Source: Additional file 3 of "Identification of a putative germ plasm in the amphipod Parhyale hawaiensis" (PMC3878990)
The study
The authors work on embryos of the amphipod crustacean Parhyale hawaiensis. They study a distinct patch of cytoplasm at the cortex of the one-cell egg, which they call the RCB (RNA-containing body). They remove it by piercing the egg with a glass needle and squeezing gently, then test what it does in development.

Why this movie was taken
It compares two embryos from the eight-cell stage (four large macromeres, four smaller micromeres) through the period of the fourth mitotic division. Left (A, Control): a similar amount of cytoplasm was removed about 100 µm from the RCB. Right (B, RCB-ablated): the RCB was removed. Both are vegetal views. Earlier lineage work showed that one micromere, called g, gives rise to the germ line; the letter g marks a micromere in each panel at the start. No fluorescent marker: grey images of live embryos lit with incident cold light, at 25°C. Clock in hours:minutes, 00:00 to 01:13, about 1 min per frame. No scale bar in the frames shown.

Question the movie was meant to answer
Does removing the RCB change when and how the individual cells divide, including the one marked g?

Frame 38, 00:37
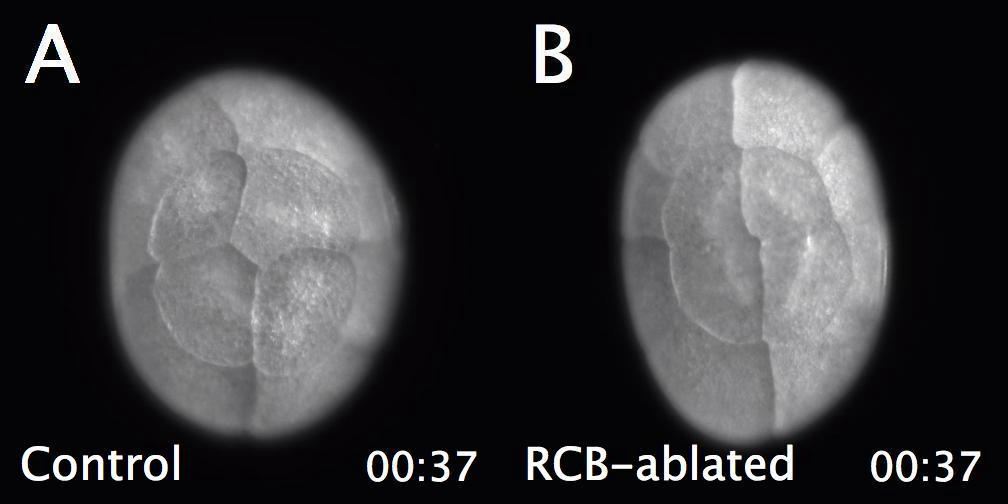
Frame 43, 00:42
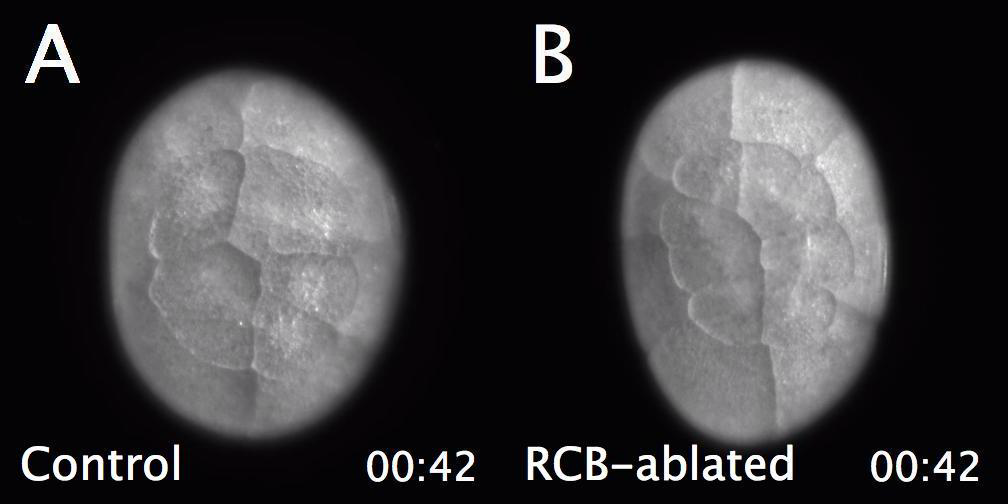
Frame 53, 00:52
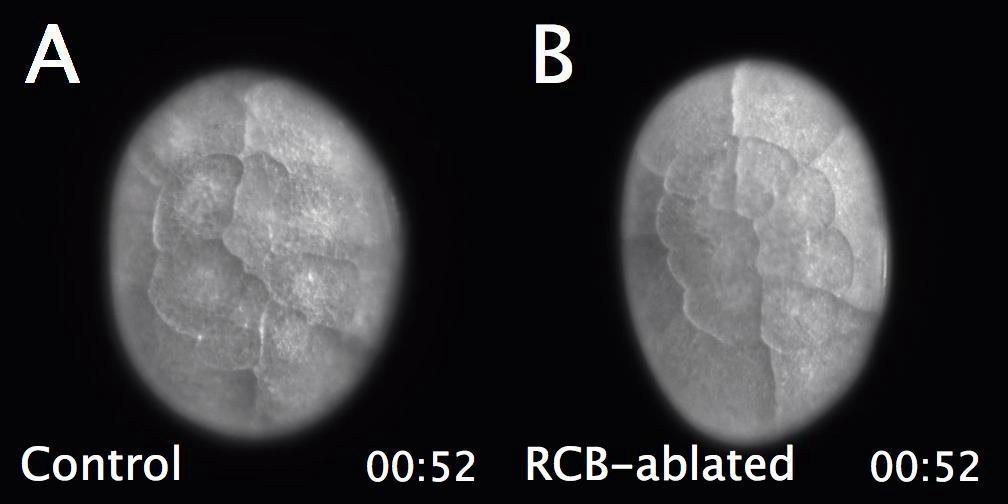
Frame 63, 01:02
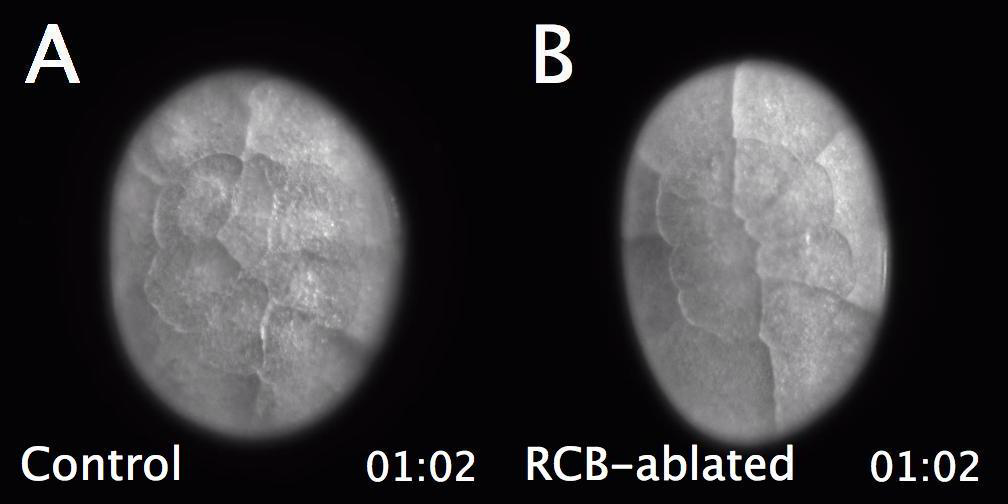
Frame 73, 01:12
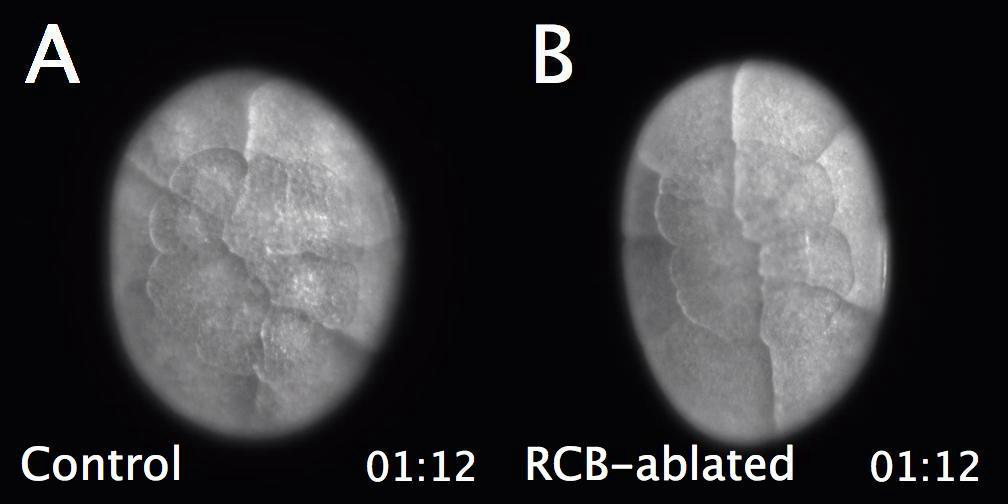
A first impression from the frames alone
G moves from last to first: control g cleaves about 30 min after ablated g, with the rest of the timetable little shifted. Seen: ablated g pinches at about 00:38-00:39, and all four ablated micromeres furrow by about 00:42. In the control the first micromere furrows at about 00:39 and g only at 01:09-01:12. Both embryos round at 00:25-00:28 and show their first macromere changes at about 00:34-00:37, so two events independent of g line up. A simple clock offset therefore cannot explain the 30 min shift. Inference: an RCB component lengthens g's fourth cycle. Loss of cytoplasm in general is not enough, because the control lost a similar amount.

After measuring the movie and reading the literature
Removing germ plasm abolishes germ-line cell's division delay
In a small crustacean embryo, the cell that founds the germ line usually divides well after its three neighbours (9 of 11 control embryos), but when a special patch of egg cytoplasm is removed that lone late division is usually lost (a lone late cell in 1 of 12), which is a main finding the paper already published.

In Parhyale the eight-cell embryo has four micromeres, one of which, g, founds the germ line. The observation claims that g divides about 30 min earlier, moving from last to first, when the RNA-containing body (RCB) is removed from the egg, while other cells keep time.

The core is real in this pair of embryos. In the control, the other micromeres furrow at 00:38-00:39, about 00:44-00:45 and about 00:49-00:50, and g only at about 01:08-01:11. In the ablated embryo the marked cell pinches at 00:38-00:39 and the rest by 00:42. Movie continuity is clean, and order within an embryo cannot come from a clock offset.

One part is wrong. Two of three control somatic micromeres are also later, by about 5 and 8 min, than their counterparts, and a control macromere at g's corner is late too. What disappears is most of the asynchrony, of which g's delay is the largest part. 'First' is not a meaningful rank when all four start within about 3 min.

The interpretation is only partly supported. The test it needs, returning or transferring RCB cytoplasm, is not reported in the parts I read, and the RCB was never followed into g. What is supported is that removing the RCB region, but not similar cytoplasm 100 µm away, usually removes the delay. In the paper's plot a lone late micromere occurs in 10 of 11 controls (g in nine) and 1 of 12 ablated embryos. Exceptions exist: 2 of 11 controls lack a g delay, and 3 of 12 ablated embryos keep cells 8-16 min late. Loss of g identity, or changed cell size, would give the same result. Ablated embryos lose normal blastomere form, polarity, gastrulation and vasa-positive cells, and a rough outline measurement gives the marked cell 19% of micromere area in the control and 23% here. g could be recognised by shape in only 3 of 12 ablated embryos.

All this is the stated purpose and published result of the paper. Figure 3 carries it as its title, appears to show these same embryos and plots 11 controls and 12 ablated embryos; the text gives the numbers and the wild-type comparison. A germ-line division delay is also known in cladocerans.

The only part not discussed in the text is a hint that somatic staggering shrinks as well. Its most direct test is not significant (p = 0.16, others 0.03-0.09). The finding is ordinary: already in the source paper.

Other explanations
1. Clock offset or different starting age. For: no stated alignment event. Against: order within each embryo is offset-free, and both embryos' first micromeres furrow at 00:38-00:39. About 2%.

2. Mislabelled g in the ablated embryo. For: g could be called by shape in only 3 of 12 ablated embryos, and in my rough outlines the marked cell is not the smallest there. Against: Methods describe blind scoring, Figure 3B marks this cell, and in this embryo no micromere is late whichever is g. Would remove 'g is first' but not 'no late micromere'. About 15-20% for the label, about 1% for the main effect.

3. General effect of piercing or cytoplasm loss. Against: controls lost a comparable amount and kept the delay in 9 of 11. Local cortical damage at the RCB site itself is not excluded. About 5%.

4. Altered cell size. For: g is normally the smallest micromere and RCB removal alters blastomere form; marked cell 19% versus 23% of visible micromere area (one embryo each, projected). Against: the difference is small and volume is unmeasured. A possible route within the main explanation, about 25%.

5. Ordinary variation between two embryos. For: 2 of 11 controls show no g delay. Against: 10 of 11 versus 1 of 12 for a lone late cell. About 1% for the group effect; one pair alone could not have shown it.

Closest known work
PMC3878990 (source; opened): nearest and identical, with the same finding, movie and figure and larger n. What is left as new in the claimed finding: nothing. Its one addition, 'little shifted', is wrong.

Its ref 36 (cited there, not opened): wild-type g delayed 10-60 min in 88% of Parhyale embryos, which answers the first reader's 'unpunctured embryos' test.

PMC3930293 (opened by keyword): in the cladoceran Bythotrephes the presumptive germ-line blastomere is division-delayed, as in most cladocerans compared. Same kind of delay in another crustacean; no ablation in the passages read.

PMC3572164 (opened by keyword): Parhyale; 30% of siRNA-injected embryos had one four-cell blastomere (germ line/visceral mesoderm or posterior ectoderm/endoderm precursor) delayed about 30 min at the THIRD cleavage. Delay gained, earlier cleavage, no RCB removal.

PMC7255879 (opened by keyword): C. elegans germ-line cells receive less CYB-3 than somatic sisters, lost in par-4. A candidate mechanism in another phylum; no germ plasm removal.

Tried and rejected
- Kymographs and correlation with the pre-division profile as an automatic furrow timer: rejected, correlation falls with cell movement too.
- Lateral movie as a replicate: rejected.
- 'g becomes first' as a real reversal: not established (1-3 min lead; 6% chance for 3 of 3).
- Somatic staggering from Figure 3C: p = 0.16, 0.09, 0.06, 0.03 across four comparisons, not claimed.
- 'No late cell in any ablated embryo': rejected, 3 of 12 have cells 8-16 min after the first.
- Literature: seven searches showed no second germ-plasm removal with this readout in the titles and openings returned; absence is not claimed.

